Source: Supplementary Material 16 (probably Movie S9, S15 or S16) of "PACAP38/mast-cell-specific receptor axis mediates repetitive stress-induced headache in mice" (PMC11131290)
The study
The authors use repeated restraint stress, or injection of the neuropeptide PACAP38 into the dura, in male wild-type mice and mice lacking the mast cell receptor MrgprB2 (KO), and image the exposed trigeminal ganglion (TG) in the live, anaesthetised animal.

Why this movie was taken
It is one of 18 TG recordings comparing groups, either without a stimulus or with one applied to the face. The file carries no label, so its number is unsure: it may be a stressed KO or PACAP38-injected KO mouse touched with a 0.4 g von Frey filament, or a vehicle-injected wild-type mouse given capsaicin in the skin. Primary sensory neurons express the calcium sensor GCaMP3 (green, brighter when calcium rises). Single panel, 5x objective, 15 frames; the methods give about 4.5 to 8.79 s per frame, and stimuli come after four baseline cycles. No clock or scale bar.

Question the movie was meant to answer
Do TG neurons change their calcium signal during the recording, and if so how many, where and when?

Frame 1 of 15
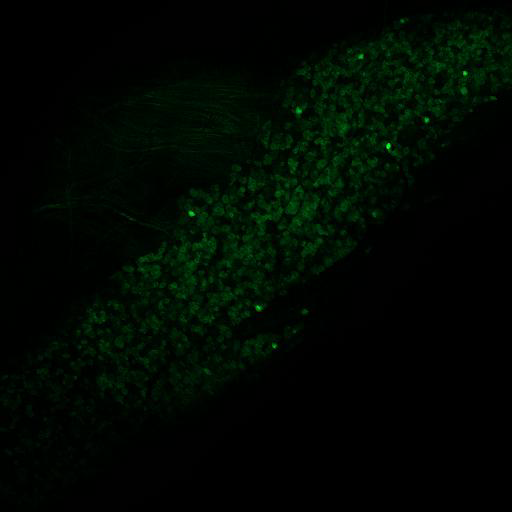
The trigeminal ganglion holds the cell bodies of the sensory neurons that serve the face and the dura, and here they form a densely packed band of hundreds of somata, with faint parallel axon bundles alongside. Each neuron is pseudounipolar: one branch of its axon runs to skin or meninges and the other to the brainstem. Spikes triggered at the periphery can invade the soma and open voltage-gated calcium channels, and GCaMP3 then brightens. The ganglion is roughly somatotopic, so a facial stimulus should recruit a limited set of cells. In this study, stress or PACAP38 is thought to act through MrgprB2 on mast cells, whose mediators could sensitize these neurons; mast cells carry no label here, and the mouse's group is uncertain.

By the stated protocol this is baseline, before any stimulus. Most neurons are at rest, with dim GCaMP3 often forming a cytoplasmic ring around a darker nucleus, as expected of an indicator largely excluded from the nucleus. About ten scattered, mostly small cells are much brighter, and the one in the close-up looks filled throughout. They may be firing spontaneously, but strong expression or chronically raised calcium in injured cells would look the same; only later frames can separate transient from fixed brightness.

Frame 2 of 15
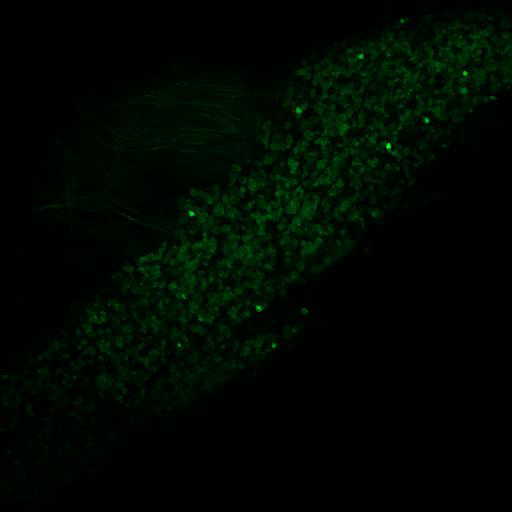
Three neurons in the middle-to-lower part of the ganglion probably fired spontaneously in this interval, still within baseline by the protocol. One compact profile in the lower ganglion, barely distinguishable from its resting neighbours a frame ago, roughly doubles in brightness and now stands out; it covers only about half the area of a typical long-bright cell, so it is a very small soma or part of one. A cell nearer the centre of the band and another between the two brighten as well. In the same region, a soma near the ganglion edge that was modestly bright has faded to less than half, back to the resting level. A brief burst of spikes invading the soma would open voltage-gated calcium channels and give such a rise, and pumps and buffering would bring it down within seconds. With one frame every several seconds, both phases can fall between frames. A slight change of focus is an alternative for these small changes, because fine texture across the ganglion also shifts.

The roughly ten bright cells of frame 1 remain bright, which favours steady high calcium or strong expression over single brief transients, though sustained firing is still possible. The bulk of the neurons stay quiet.

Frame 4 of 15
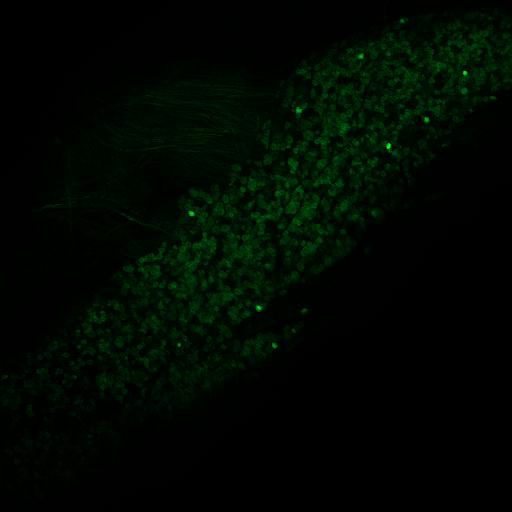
The ganglion reaches the end of its nominal four-cycle baseline with no new neuron clearly activated, so there is no sign of a spreading or coordinated discharge. Of the cells suspected of firing earlier, the two nearer the centre of the band have sunk back among their resting neighbours within one frame, as expected of brief transients. The small soma lower down dims by about a third, then recovers to nearly its earlier brightness. Calcium clearance after a few spikes, with a second burst in that cell, would fit. Cells at the ganglion margin also brighten and dim between these frames, and rings in the lower ganglion soften slightly, so slight movement through the focal plane could contribute and the reading of spontaneous firing remains provisional.

The roughly ten brightest neurons persist with only small fluctuations. Over several frames a single brief calcium transient would probably have decayed, so strong GCaMP3 expression, chronically raised calcium or sustained firing remain the likelier explanations. Any stimulus response should now appear as additional cells brightening against this stable set.

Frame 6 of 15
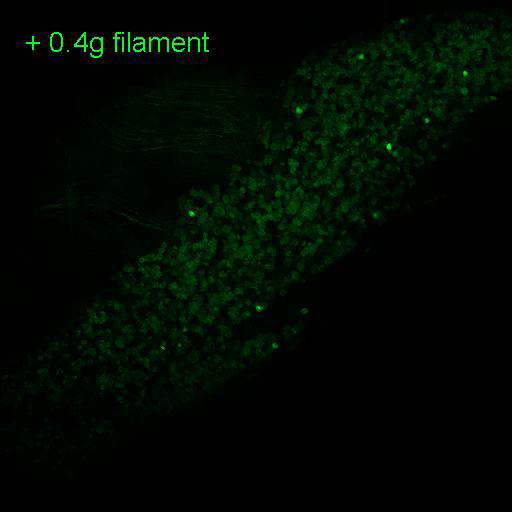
The ganglion has now entered the stimulus period, with a 0.4 g filament marked as applied to the face. This rules out the capsaicin option and leaves the two MrgprB2-knockout options, although the caption itself does not report genotype. Across the two stimulus frames no cluster of neurons switches on, but a few single cells do change. In the first, the cell nearer the centre of the band that brightened during baseline lights up again at the same place, to nearly twice its resting level. In the second, two profiles low in the ganglion that were dark before brighten about 2.5-fold or more. The small lower soma falls to rest in the first stimulus frame and partly recovers in the second. The long-standing bright cells hold their places.

Light bending of facial skin should open mechanically gated channels such as Piezo2 in touch endings, and sensitized afferents would be expected to send more spikes to the soma. These one-frame rises could be sparse touch responses. However, one repeats a cell already active before touch, and the number is no higher than in the busiest baseline frame, so spontaneous firing explains them equally well. One of the two dark-before profiles is smaller than most somata, so an autofluorescent or moving cell is also possible. GCaMP3 detects single spikes poorly, so weaker responses may be missed.

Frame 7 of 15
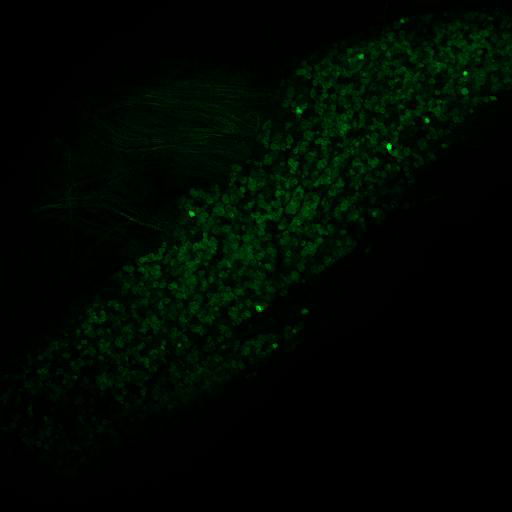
The filament caption disappears, so the touch has probably ended after about two frames (roughly 9–18 s), and the ganglion still shows no group of newly active neurons. Of the two profiles that lit up low in the ganglion during the touch, one is back at rest and the other has lost most of its rise but is still slightly bright, as a decaying calcium transient would be. The cell nearer the centre that flashed at the start of the touch stays at rest, and the small lower soma stays weakly bright. The long-standing bright cells remain, and the axon bundles beside the ganglion stay faint. One modestly bright cell near the edge dims, a change no larger than its baseline swings.

The two brief rises are timed to the touch, but baseline produced as many without one, so none counts as a convincing response. A light touch may evoke only a few spikes in rapidly adapting touch afferents, too little calcium for GCaMP3 to report at this frame rate, or the responding cells may lie below the focal plane. If this is a knockout, weak recruitment would fit a loss of mast-cell-driven sensitization, but one recording without its wild-type counterpart cannot show that. Late after-discharge remains possible.

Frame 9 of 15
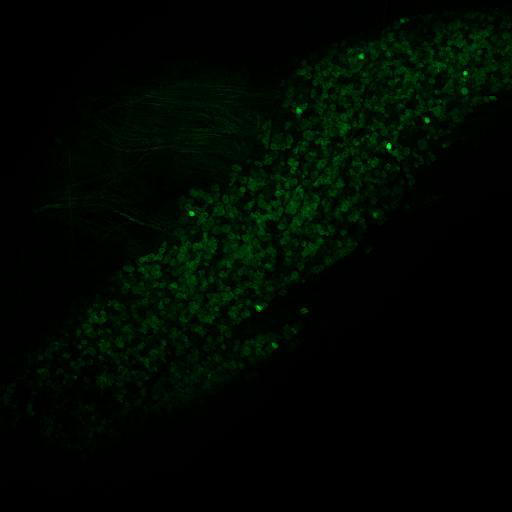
Most of the ganglion stays quiet over the two frames after touch (roughly 9–18 s), with no late after-discharge: no resting soma brightens clearly, and no group of neighbours comes on together. In other pain and itch models, gap-junction coupling in sensory ganglia increases and may spread excitation between neurons and satellite glia [PMC8909456]; no such spread appears here, although isolated spikes would be missed. The small lower soma that brightened in baseline, and flickered through the touch, now drops to the resting level. Its on-and-off course suggests repeated bursts rather than one slowly clearing transient, if it is a neuron.

The same bright cells have now held their signal for about 36–70 s. GCaMP3 follows a brief calcium rise down within seconds, so these cells more likely express the sensor strongly or hold calcium chronically high, as stressed or injured neurons might, than respond to touch; tonic firing remains possible. The lowest end of the ganglion is meanwhile darkening, already about a quarter below its starting signal. Neighbouring resting cells fade together there from the end inward, which fits loss of focus or fluid covering the tissue better than a calcium change.

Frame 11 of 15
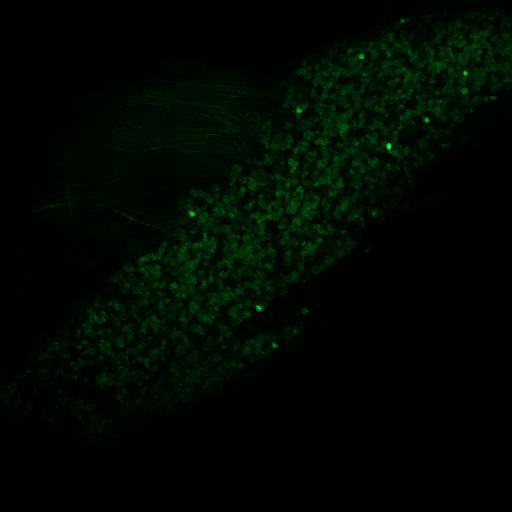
Nearly all the ganglion remains at rest four to five frames after the touch (roughly 18–44 s), and no neighbouring group has brightened. One small profile at the edge of the lower ganglion brightens about 1.5-fold for a single frame and is back at rest by the next, an isolated event like those seen before touch. Piezo2 currents inactivate within milliseconds and touch afferents stop firing soon after contact ends, so a response this late would have needed slower sensitizing signals, such as inflammatory mediators or glial coupling. No widespread or sustained effect of that kind appears here.

The persistent bright cells all stay in place, with only the small frame-to-frame fluctuations they showed in baseline. The striping in the bright cell at the lower edge has given way to a rounder outline, which points to movement during the scan rather than firing. Their long persistence continues to favour strong sensor expression or chronically raised calcium. The lowest end of the ganglion fades further, to about a third below its starting signal, while the rest of the tissue and the axon bundles hold steady; any response there would now be hard to see.

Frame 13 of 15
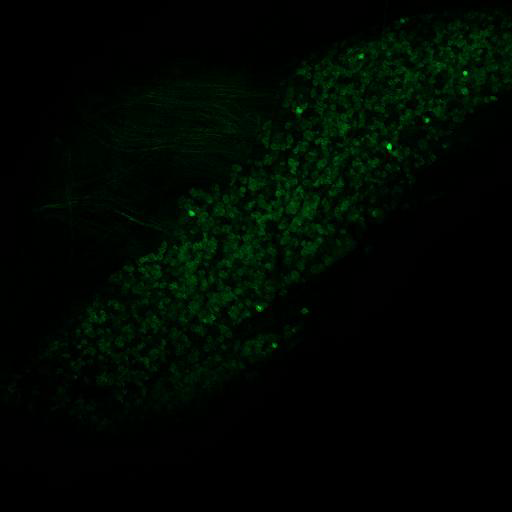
The trigeminal neurons remain at rest about six to seven frames after the touch (roughly 27–62 s), with no group of neighbours brightening together. A tiny profile in the lower ganglion brightens in the latest frame, about 1.5-fold, on the scale of the isolated flickers seen throughout; a brief spontaneous transient or movement could explain it. The axon bundles beside the ganglion do not change. A volley of spikes should raise calcium in particular fibres and their own cell bodies, and neither is seen.

The long-standing bright cells all keep their places and none shows a progressive decline, since the small dips in individual cells reverse from one frame to the next. That steadiness still favours strong sensor expression or chronically raised calcium over a shared response to touch. By contrast, the somata at the lowest end of the ganglion continue to vanish together and have lost nearly half their starting signal. Resting neurons have little calcium signal to lose, so this is more likely tissue tilting out of focus, or fluid spreading over it, than a physiological fall.

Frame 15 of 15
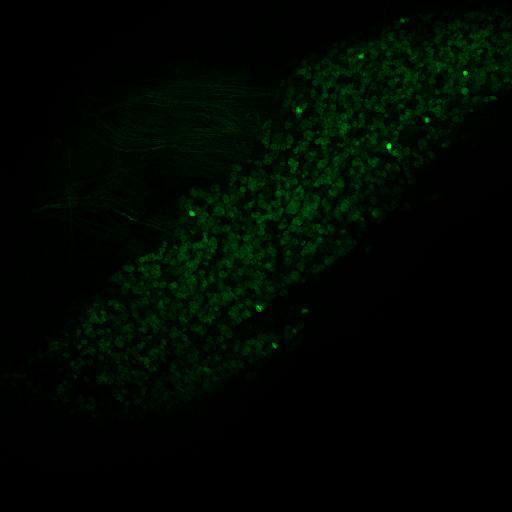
The ganglion ends the recording with most neurons at resting calcium and no touch-evoked group of active cells, even eight to nine frames after the filament caption disappeared (roughly 36–79 s). A few isolated cells do change. The soma near the lower edge that was modestly bright at the start, then silent, brightens again to about twice rest in the last frame, so it probably fires spontaneously on occasion, though focus could contribute. The small lower soma returns weakly for one frame, and a tiny profile toward the upper end doubles in one frame and has lost most of its rise by the last. A faint patch beside one of the brightest cells stands out slightly more at the end, which could be movement, since cells in several places look striped.

The original bright neurons persist for the whole movie, about 63–123 s, favouring strong GCaMP3 expression or chronically raised calcium. The lowest end of the ganglion has lost more than half its signal, so responders there would be missed. The count of convincing touch responders is zero, with three brief touch-time candidates that do not exceed baseline. That would fit weak sensitization without MrgprB2, but the group is inferred, sparse spikes could escape GCaMP3, and a wild-type comparison is needed.

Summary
The trigeminal ganglion holds the cell bodies of sensory neurons serving the face and dura. Mechanically gated channels in touch endings turn skin bending into spikes. Spikes that invade the soma open voltage-gated calcium channels, and GCaMP3 reports the calcium. During baseline (frames 1–4, about 0–26 s), most neurons stayed dim and about ten scattered, mostly small cells were bright. One edge soma faded after frame 1, and three small cells in the middle-to-lower ganglion brightened at frame 2 (4.5–9 s), probably spontaneously. A 0.4 g filament was marked at frames 5–6, beginning about 18–35 s, and had gone by frame 7 (27–53 s). At frame 5 one of the baseline-active cells flashed again, and at frame 6 two more small profiles flashed low in the ganglion. No group of neurons switched on then or by frame 15 (63–123 s), isolated flickers continued at frames 10, 13, 14 and 15, and the bright cells persisted. In this study, mast cell mediators are thought to sensitize these neurons through MrgprB2. A quiet ganglion would fit a knockout, but the genotype is inferred.

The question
The movie answers partly. Yes, a few neurons probably change their calcium, mostly in the lower half of the ganglion, but I saw no convincing touch-evoked response. Three brief rises fall in the touch frames: one at a site already active in baseline and two new. Baseline frame 2 alone had three, so the touch added nothing clear. Brevity does not exclude them: in a sister recording with the same filament, two whole somata rose about 2.5-fold for a single frame during touch. One of the frame 6 profiles here is much smaller than a soma. Touch-time events were also few in the four sister filament recordings compared, so sparseness alone does not reveal genotype. Zero convincing responders is not proof of silence: single spikes can escape GCaMP3, deep cells are unseen, and the lowest end of the ganglion loses over half its signal, from about the touch to frame 15, probably by leaving focus or being covered by fluid. Per-cell counts across animals and labelled wild-type recordings are needed.

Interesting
First, the persistent bright cells are scattered rather than clustered, and the one seen close up in frame 1 looked filled through the nucleus. They may be stressed or injured neurons with chronically high calcium, or strong expressers. I am confident of their persistence, but not its cause. A calcium-insensitive co-reporter, ratiometric imaging, and staining for the injury marker ATF3 would separate these.

Second, the small lower soma is intermittent rather than slowly fading: bright at frame 2, dimmer at 3, bright at 4, at rest at 5, weakly on at 6–8, at rest from 9 and weakly on again at 14. Repeated bursts would give this, and its course does not closely follow the focus-driven swings of cells at the margin. Confidence is moderate, because it is smaller than most somata and focus still matters. Faster volumetric imaging, then blocking spikes with tetrodotoxin plus a Nav1.8 blocker, would test this.

Third, two other cells also brighten twice: one near the centre of the band at frames 2 and 5, and the edge soma at frames 1 and 15. Recurrence at a fixed place favours spontaneously active neurons over passing cells, though repeated focus shifts could mimic it; confidence is low to moderate. Longer unstimulated recordings, followed by repeated touches with motion correction, would show whether such cells fire at random or become time-locked to touch.

